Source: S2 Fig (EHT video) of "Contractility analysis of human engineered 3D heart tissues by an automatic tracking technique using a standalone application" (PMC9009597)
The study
The authors build software that measures contractile properties and surface area from high-speed bright-field videos of engineered heart tissues (EHTs), and apply it to tissues made from human stem cell-derived cardiomyocytes (HES3 NKX2.5-EGFP/COUP-TFII-mCherry reporter line) with 0 to 10% adult human cardiac fibroblasts.

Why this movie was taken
It is an example of the tracking step. One EHT, formed around two flexible PDMS pillars with unpainted, transparent tips, is seen in bright field at 2x; no fluorescence is shown. Under the label "Center of the pillars", the two blue dots are software overlays marking the computed pillar centres. There is a single panel, with no clock or scale bar. Contraction recordings in the study were made at 100 frames per second with 1 Hz electrical pacing for 10 s; the fibroblast ratio, culture day, pacing and frame interval of this clip are not stated.

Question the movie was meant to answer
Can the centres of the two pillars be located in each bright-field frame, and how, if at all, do their positions change over the recording?

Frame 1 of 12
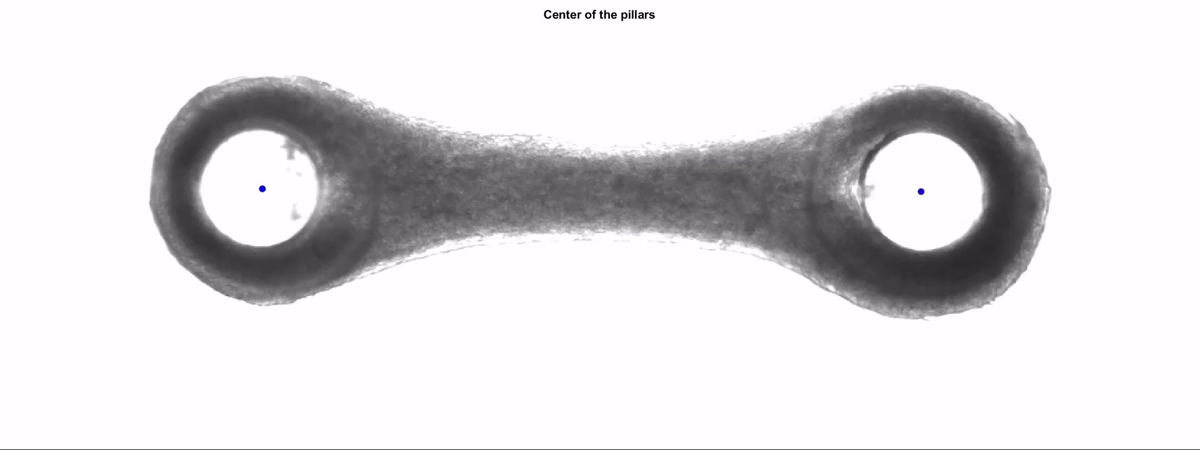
The engineered heart tissue is a strip of human stem cell-derived cardiomyocytes in a compacted matrix, anchored around two flexible PDMS pillars; adult cardiac fibroblasts may be mixed in, though this clip's ratio is not stated. In such tissues generally, cells pull on the matrix during culture and remodel it until the pillars stop further shortening. The tissue here shows that outcome: a narrow waist joins two thick collars, dense enough to block most of the transmitted light, while the clear pillar tips stay bright. The narrowing probably reflects tension carried along the long axis, which in other tissues of this kind aligns the cardiomyocytes.

In a beat, depolarization raises cytosolic calcium, myosin pulls on actin, and the coupled cells shorten together. The pillars bend inward, storing elastic energy that helps re-lengthen the tissue as calcium is removed. Pillar displacement therefore reports force once stiffness is known, and the tracked centres test whether that motion can be read from bright field alone.

At this moment the tissue is intact and firmly seated on both pillars, and each computed centre sits near the middle of its clear tip. One frame cannot separate diastole from partial contraction, so this spacing is only a reference.

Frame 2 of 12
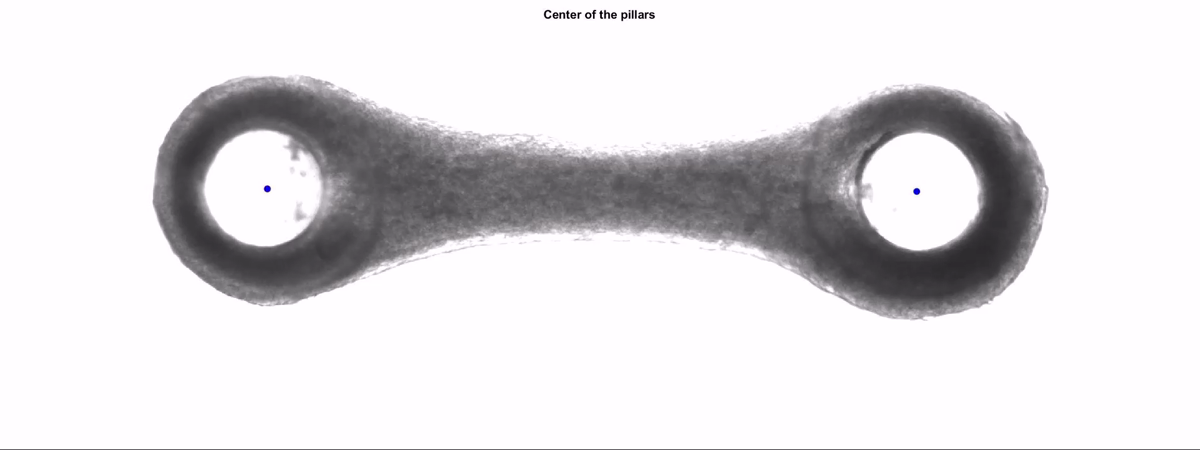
The tissue is now more contracted than in the first frame: both pillars have bent toward each other. The clear tips come about 1.1% closer together and the computed centres about 1.4%, a difference within the jitter of the computed positions. Each collar moved inward with its pillar, about four-fifths as far as the tip. That is expected if the tissue grips the post below its free end, since a bending post moves most at its tip, so there is no sign of the cells slipping on the posts. Opposite movements at the two ends rule out simple drift of the dish, and the near-equal displacements fit one tension carried through the waist to two posts of similar stiffness.

The likely cause is a calcium-triggered twitch, with cross-bridges shortening coupled cardiomyocytes along the strip. Slow remodelling by fibroblasts or cardiomyocytes would also pull inward, but it takes hours to days and is unlikely in a contraction recording; a return to the longer spacing would exclude it. Frame 1 was therefore the more relaxed state, though not necessarily full diastole. Without the frame interval, this frame could lie on the rise, peak or decline of a beat.

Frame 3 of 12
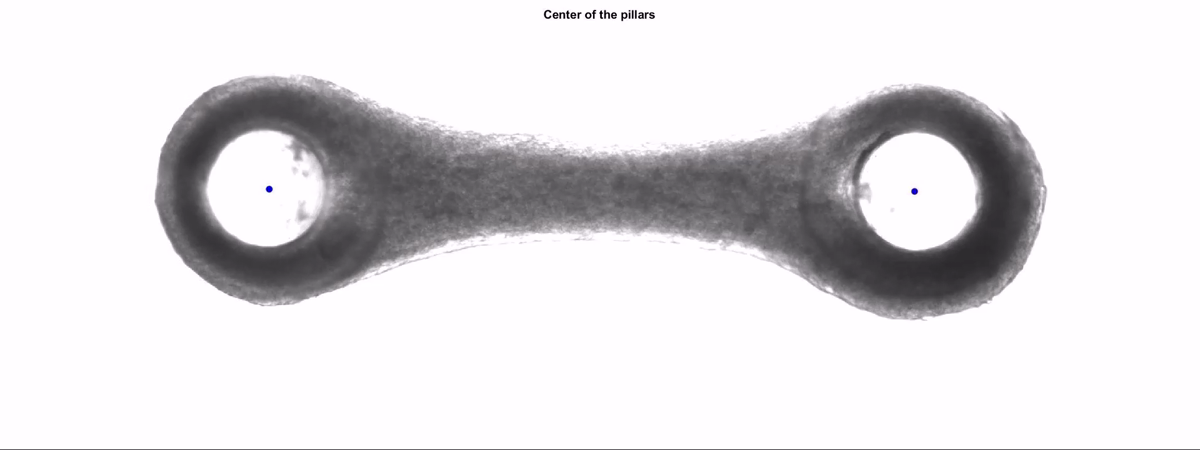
The cardiomyocytes are still shortening the tissue, but this step is smaller than the last. The pillar centres come together by roughly a further 0.6–0.7%, about half to two-thirds of the previous change, for a total of around 2% since frame 1. Both posts again bend inward, with little sideways movement, and the collars follow their pillars, so force still runs along the strip and the attachment holds.

If the frames are evenly spaced, shortening is slowing. That would fit a twitch nearing its peak: the bent posts push back harder as they deflect, while cytosolic calcium has probably begun to fall and fewer new cross-bridges are recruited. Uneven sampling, or frames taken from different beats, could give the same pattern.

The waist is about half a percent broader than in frame 1 and slightly darker, too little to see by eye. This is the direction expected if the cells keep their volume as they shorten, and it suggests that the strip itself contracts while the posts tilt. The posts have not yet recoiled, so relaxation, the test that separates a beat from slow compaction, is still to be seen.

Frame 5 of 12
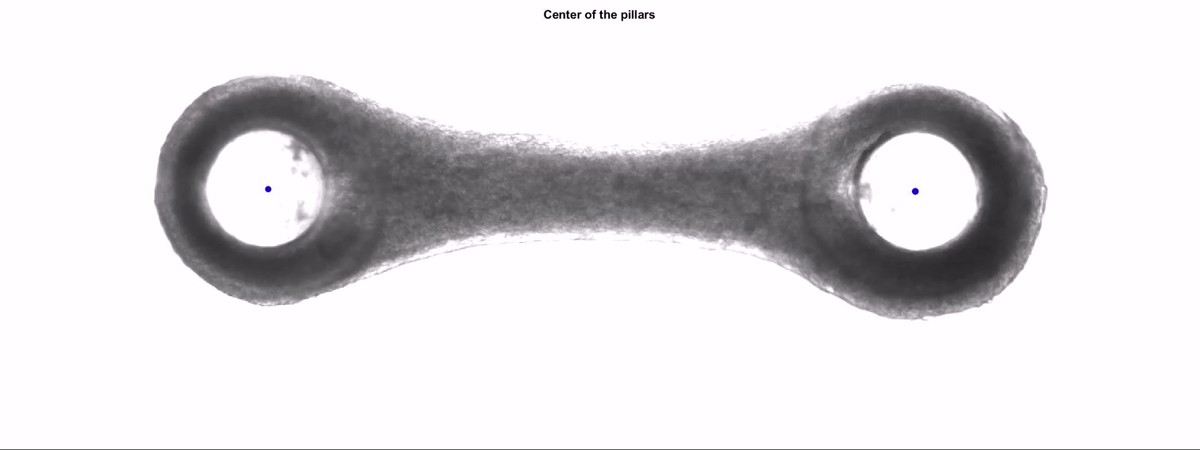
The tissue passes through peak shortening and then begins to relax. The pillars are almost still between frames 3 and 4, where the spacing changes by only about 0.1%, no more than the jitter of the computed centres. Active tension and post recoil are therefore close to balanced there. By frame 5 the centres are about 0.2–0.3% farther apart than in frame 3, having regained only a small part of the roughly 2% shortening seen since frame 1. The change is small, but both clear tips and the tissue of both collars move outward together, so it is real recoil and not an error in placing the centres.

This is the first sign of the reversal that slow compaction would not produce, so it favours a beat, though full re-lengthening is still needed. The flat top also suggests that frames 3 to 5 lie within one contraction, provided they are consecutive.

Underneath, SERCA and the sodium–calcium exchanger are probably lowering cytosolic calcium. As cross-bridges detach, the bent posts begin to pull the cardiomyocytes longer. Most of the shortening remains, so the cells are still bearing substantial active tension.

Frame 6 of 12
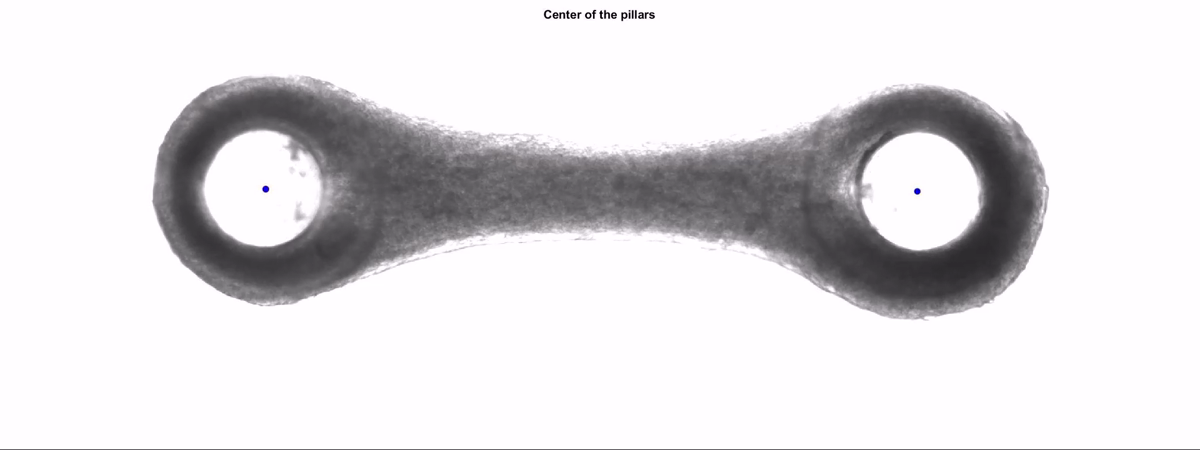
The tissue is now clearly relaxing: both pillars recoil outward by similar amounts, and their centres separate by about 0.6–0.7% more than in frame 5. Roughly half of the shortening seen since frame 1 has been recovered. This step well exceeds the tracking uncertainty, so it strengthens the case for a twitch and makes slow compaction a poor explanation for the movement.

At the left post, the clear tip, its tracked centre and the surrounding collar shift outward together. The tissue therefore stays seated on the post, and the computed centre follows real pillar motion.

Underneath, calcium is probably leaving the cytosol and troponin, so fewer cross-bridges re-form after detaching. As active tension falls, elastic energy in the bent posts, with some recoil of the matrix and titin, stretches the cardiomyocytes back. If the frames are evenly spaced, relaxation is speeding up after a slow start. The centres remain closer than in frame 1, so re-lengthening is incomplete.

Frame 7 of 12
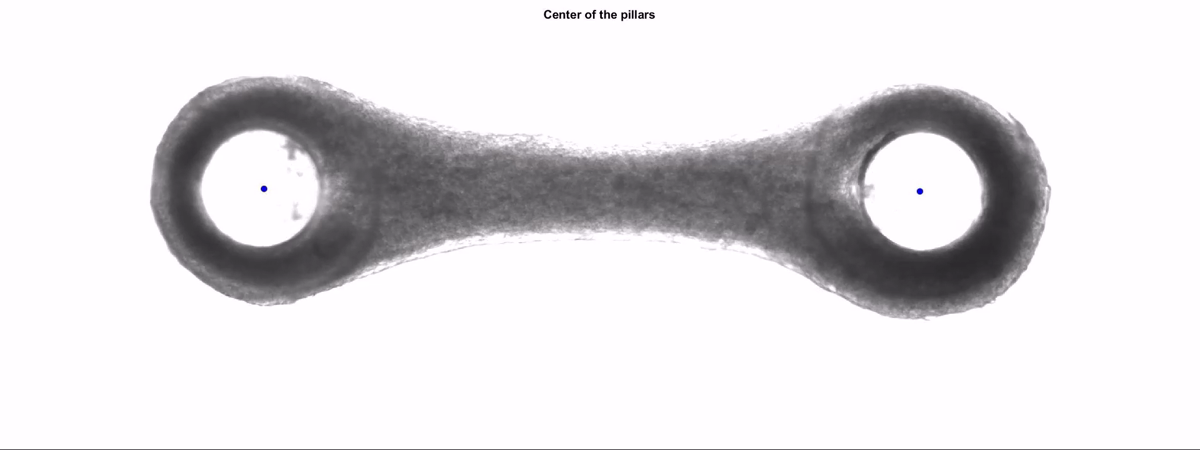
The tissue relaxes further: the pillar centres separate by about another 0.65–0.8%, so some 80–90% of the shortening seen since frame 1 has now been recovered. Both posts again recoil outward by similar amounts. At the right post the clear tip, its tracked centre and the outer edge of the collar shift together, so the seating held through unloading here as well as at the left post.

The computed centres suggest a step like the last one, but the clear tips themselves moved about a third farther than before. If the frames are evenly spaced, lengthening is therefore still speeding up. The straightening posts have less stored energy left to pull with, so faster lengthening probably means that the resistance of the cells is dropping quickly, with cross-bridges detaching as calcium is cleared.

A small shortening relative to frame 1 remains. Some cross-bridges may still be bearing load, or viscous drag in the matrix may be delaying the last of the re-lengthening; pillar position alone cannot separate these.

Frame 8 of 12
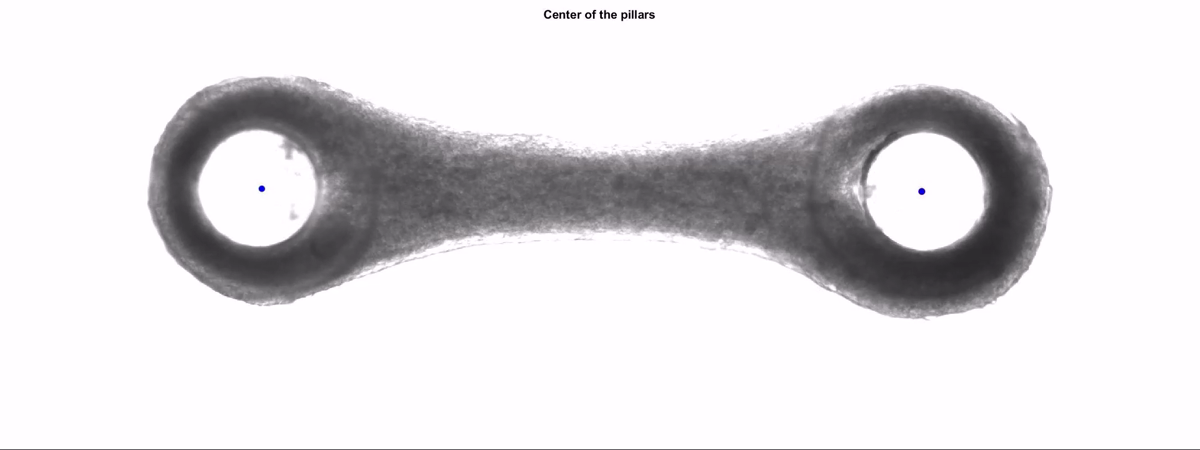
The tissue has relaxed past its frame 1 length: the pillar centres move apart by roughly another 0.6–0.75%, leaving the tips and collars about 0.5% farther apart than in frame 1, and the computed centres about 0.2%. Frame 1 was therefore already partly contracted. The full shortening is at least 2.2–2.4%, and recovery measured against frame 1 overstated how far relaxation had gone. The return also shows that the inward pull was a reversible contraction, very probably a twitch, and not lasting compaction.

At the left post, the clear tip, the tracked centre and the outer margin of the collar shift outward together, while the right post moves outward by a similar amount. For a given pillar spacing, the collars are where they were on the way in. The tissue has therefore gone through loading and unloading without detectable slipping.

Underneath, calcium is probably falling toward its diastolic level and fewer cross-bridges bear load, while the posts give back the energy stored during shortening. This step is about as large as the last, so no diastolic plateau is in sight yet.

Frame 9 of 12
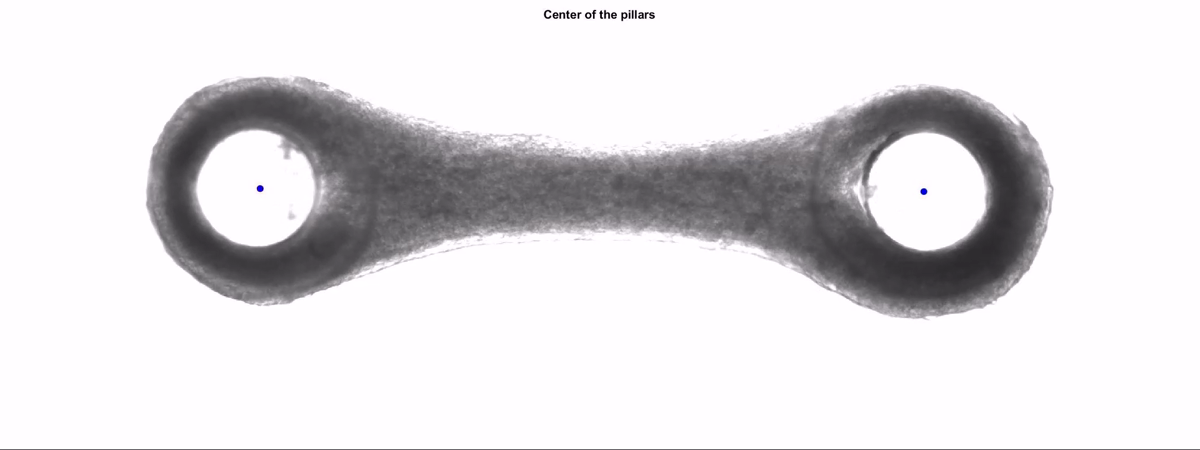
The tissue is still relaxing, but more slowly: the pillar centres separate by roughly another 0.5%, about a third less than the step before if judged by the clear tips. Both posts recoil outward by similar amounts, and at the left one the clear tip, tracked centre and collar margin move together, so it is real lengthening. Measured from this longest state so far, the contraction had shortened the spacing by about 2.6–2.9%.

Underneath, the last force-bearing cross-bridges are probably detaching as SERCA and sodium–calcium exchange bring calcium toward its diastolic level, with viscous matrix perhaps slowing the final stretch. A slow tail fits too: nearly straight posts have little energy left to pull with. If frame spacing is even, lengthening is past its fastest phase, but there is still no plateau to define diastole. An opposing inward pull would mark the next beat.

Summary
Engineered heart muscle works here as a spring-loaded strip. Coupled cardiomyocytes shorten and bend two elastic pillars, whose stored energy helps re-lengthen the tissue. No clock is shown, so times are frame numbers. The movie covers one contraction, entered part-way: frame 1 was already shortened by about 45% of the full excursion. Shortening peaked as a flat top at frames 3 and 4. Recoil began by frame 5, was fastest between frames 6 and 8, passed the frame 1 spacing by frame 8, and slowed from frame 9. Over frames 10 to 12 the spacing levelled off, with a last step of less than 0.1%, so the tissue was close to its resting length. Measured from there, peak shortening is about 3.1–3.3% of the pillar spacing. The waist broadened by about 1% at the peak and thinned again. The collars moved about four-fifths as far as the tips and retraced their path, so no slipping was detected. This reversible cycle is best explained by a twitch, with calcium-driven cross-bridge cycling followed by calcium removal, but calcium was not imaged. No second beat begins.

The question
Yes for location: in all 12 frames the software placed a centre near the middle of each clear tip, despite dense surrounding tissue. Each sits about 3% of a tip diameter toward the waist, a roughly constant offset that largely cancels in displacement. Yes for motion: both centres moved inward along the long axis (frames 1 to 3), paused (frames 3 to 4), then moved outward to a near-plateau (frames 10 to 12), by nearly equal amounts and with little sideways movement. Opposite motion rules out dish drift. Independent tracking of the clear tips gives the same curve; the computed spacing scatters around it by about 0.1% of the spacing, roughly 3% of the beat. That jitter matters only for the smallest steps. Beat rate, velocities and force still cannot be obtained without timing, scale and pillar stiffness. Force also needs the height at which the tissue grips the posts: in similar devices, tissue nearer the tip moves the pillar farther for the same force (PMC12683227).

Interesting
1. The tissue seems to relax more slowly than it shortens: the fastest visible lengthening is about 70% of the fastest visible shortening, and recoil takes some eight frame steps. Slow calcium removal is one possibility; in other stem cell-derived cardiomyocytes calcium decay speeds up with maturation (PMC9676373). Cross-bridge kinetics or matrix viscosity are others: in human trabeculae, blocking the sarcoplasmic reticulum left the first half of relaxation unchanged (PMC6198135). Confidence is low to moderate, as even frame spacing is assumed and the onset is missing. Timed calcium and displacement recordings, with SERCA inhibition and passive stretch tests, would separate these.

2. The two posts deflect almost equally, but the strip between them does not retrace its path. At the same pillar spacing, tissue along the waist and the shoulder by the right post lies slightly nearer that post during relaxation than during shortening, by about 0.1% of the spacing. The end near the left post may contract and relax slightly earlier, or the two halves may differ in stiffness or viscosity. Confidence is high for the equal deflection, moderate for the internal shift and low for its cause. Calcium or voltage mapping could test the order of activation.

3. The collars look densest around the outer sides of the pillars, with paler tissue facing the waist. The outer loop may bear the load and accumulate matrix or cells there. Confidence is low, because thickness and pillar optics also affect brightness. Confocal sections stained for sarcomeres, fibroblasts and collagen could test this.

